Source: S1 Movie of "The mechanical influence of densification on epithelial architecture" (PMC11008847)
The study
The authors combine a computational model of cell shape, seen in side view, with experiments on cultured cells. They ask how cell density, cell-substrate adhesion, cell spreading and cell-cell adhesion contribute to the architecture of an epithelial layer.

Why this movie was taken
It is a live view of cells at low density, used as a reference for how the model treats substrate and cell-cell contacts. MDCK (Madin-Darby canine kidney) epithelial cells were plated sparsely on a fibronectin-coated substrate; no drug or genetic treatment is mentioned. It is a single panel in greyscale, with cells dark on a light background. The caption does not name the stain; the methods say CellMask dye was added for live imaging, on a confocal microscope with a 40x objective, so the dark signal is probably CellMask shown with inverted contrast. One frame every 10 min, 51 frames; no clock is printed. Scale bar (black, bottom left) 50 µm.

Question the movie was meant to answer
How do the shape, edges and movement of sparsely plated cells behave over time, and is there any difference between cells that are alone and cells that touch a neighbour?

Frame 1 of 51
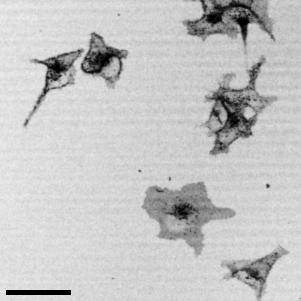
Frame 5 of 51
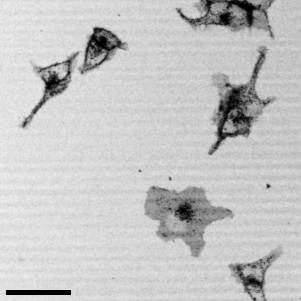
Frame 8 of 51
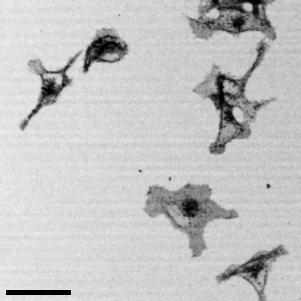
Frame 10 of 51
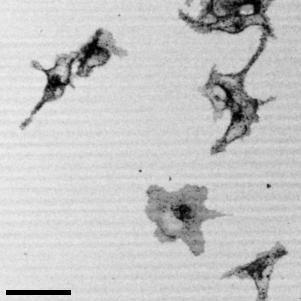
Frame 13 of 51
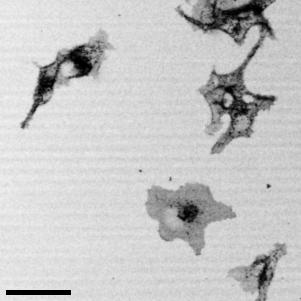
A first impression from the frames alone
Tips of very mobile cells stay at, or return to, the same substrate points for hours. Several tips barely move relative to the fixed debris while the attached bodies change completely. The cluster's side spike ends at nearly the same place from frame 1 to about frame 43. The left member's side-process tip holds its place to about frame 28, and the lower-right cell's upper tip to about frame 29. The cluster's lower tip stays in a small zone, retracts around frames 43-45, then by frames 49-51 is back close to where it was around frames 15-21. The notes treat site fidelity mainly as a peculiarity of the broad lone cell. The frames suggest a general rule in which edges turn over in 10-30 min but a few anchors last 20-40 times longer. Long-lived integrin adhesions could explain this. Return to a vacated site would also fit uneven fibronectin, deposited matrix or a retraction fibre left behind, which is inference. It would mean outline is set by a sparse set of pinned points more than by contact.

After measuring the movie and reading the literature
A few cell tips hold position for hours
In one movie of sparse kidney cells, a few pointed tips stay within about 2 µm of one spot for hours while the cell body moves, but most tips do not, and returns to abandoned spots are few and not clearly above chance.

What cannot be tested comes first: the movie has no adhesion marker and no view of the fibronectin, and no other movie of the paper shows cells from above. Everything below comes from one field.

Sparse MDCK cells were filmed for about eight hours. I corrected the small drift on fixed debris, outlined the cells and followed their tips.

Some tips do stay. The lower-right cell's upper arm keeps its tip to a median of 1.4 µm over frames 2-30, thins to a thread, and is gone within one frame. The pair's upper-left process moves a net 1.0 µm over frames 8-28 while the pair's body moves 23 µm. In 7 of 7 chosen windows the tip's median deviation was below the body's, though net displacement was smaller in only 5 of 7. The side spike is two stances about 5 µm apart, not one point.

Such tips are a minority: 18 of 255 tracks lasted two hours. Tips as a class barely outlast ordinary edge (+0.05 in the chance of edge still being there after two hours). Sharp tips did better (+0.15), but I made that split afterwards, and it reversed in the lower-right cell. The longest track was about 5 times the random-edge median, not 20-40 times, and lifetimes form one tail. A general rule of pinned points is not supported, and contact was never varied.

Two tips clearly left and came back: the cluster's lower tip, and the pair's upper-left process, which the first reader missed. The lower-right arm did not. Among events on new ground, 13 of 105 hit an old tip site against 5.5 expected (p = 0.002). After longer vacancy it was 7 of 87 against 3.75 (p = 0.07), and by settling place 4 of 87 against 3.0 (p = 0.34). That is not firm evidence for memory. No membrane residue showed at three of three vacated sites; an added fibre of 6 grey levels would have shown, a fainter one or unstained matrix might not.

The most likely account is ordinary: processes held by adhesions stretch as the body pulls, then release. The shape change is seen; the adhesion is inferred. Returns fit geometry and chance at least as well as memory.

The nearest known result is PMC8257581, where MDCK cells on fibronectin lay down matrix and turn back into visited ground. What is left here is a small description at the level of single tips. The source paper uses the movie only to say that touching cells protrude and move more, and the four figures viewed do not plot tip position.

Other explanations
1. Substrate memory pulling tips back, about 15% as a contributor. For: 13 of 105 new-ground events hit an old tip site against 5.5 expected, p = 0.002 (3 empty frames, first contact). Against: 9 of 105 against 4.4 (p = 0.03) by last position; with 5 empty frames, 7 of 87 against 3.75 (p = 0.07) and 4 of 87 against 3.0 (p = 0.34). Four settings were tried without correction and events share cells. The lower-right arm did not return in 21 frames.
Visible residue: none at 3 of 3 vacated sites; 61%, 32% and 46% of nearby background windows were as dark or darker. An added synthetic fibre of 6 grey levels gave z of -6.1, -6.3 and -4.1, so it would exceed the 5th percentile of background at all three, narrowly at the lower-right site (-5.99). Fainter fibres and unstained matrix are not excluded. The real fibre of frames 1-4 was no clean control, because the dark pixels were mostly within the cell mask.
2. Geometry and chance, about 60% for the returns. The body stays near and few directions are open; the local chance for the upper-left process to hit its old site was 0.115.
3. Uneven fibronectin, about 10%: untested, coating not visible.
4. Drift or repeated frames, under 5%: corrected or excluded. Selection of the best-looking tips is real: 18 of 255.
5. Different processes using one zone: partly true of the side spike, thread then broad sheet; possible for the pair process, whose owner is uncertain.

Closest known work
Nearest: PMC8257581 (opened, passages). Isolated MDCK cells on fibronectin patterns deposit fibronectin and laminin and turn back into ground already visited. Same: cell type, coating, return to visited substrate. Different: whole-cell trajectories, with conditioned-substrate tests. Left as new here: only the description of single process tips holding or regaining a spot, 2 clear returns, no mechanism.
PMC7614879 (opened, passages): retraction fibres and lasting adhesions guide respreading into the mother footprint. Different: mitosis, MCF10A.
PMC4167701 (opened, passages): filopodial integrin adhesions mature as the lamellipodium cycles over them on fibronectin. Different: fibroblasts, cycles of about a minute, labelled adhesions.
PMC3088653 (not opened; search result): theory of outline from protrusion and adhesion.

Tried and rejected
- Lifetime classes 20-40 times apart: rejected, one continuous tail and about 5 times at most against the random-edge median.
- All tips outlasting edge: rejected, +0.05; sharp tips alone +0.15, post hoc, reversed in the lower-right cell.
- Shuffled-tip null (0 tracks of 12 frames in 20 shuffles): true but too easy, since any connected feature persists.
- First return test (33 hits against 10): rejected, counted consecutive frames of one event; replaced by events.
- Residue statistics of a check: background spread inflated; replaced by local tests with an injected fibre.
- Frames 1-4 fibre as positive control: rejected, mixed with cell process.

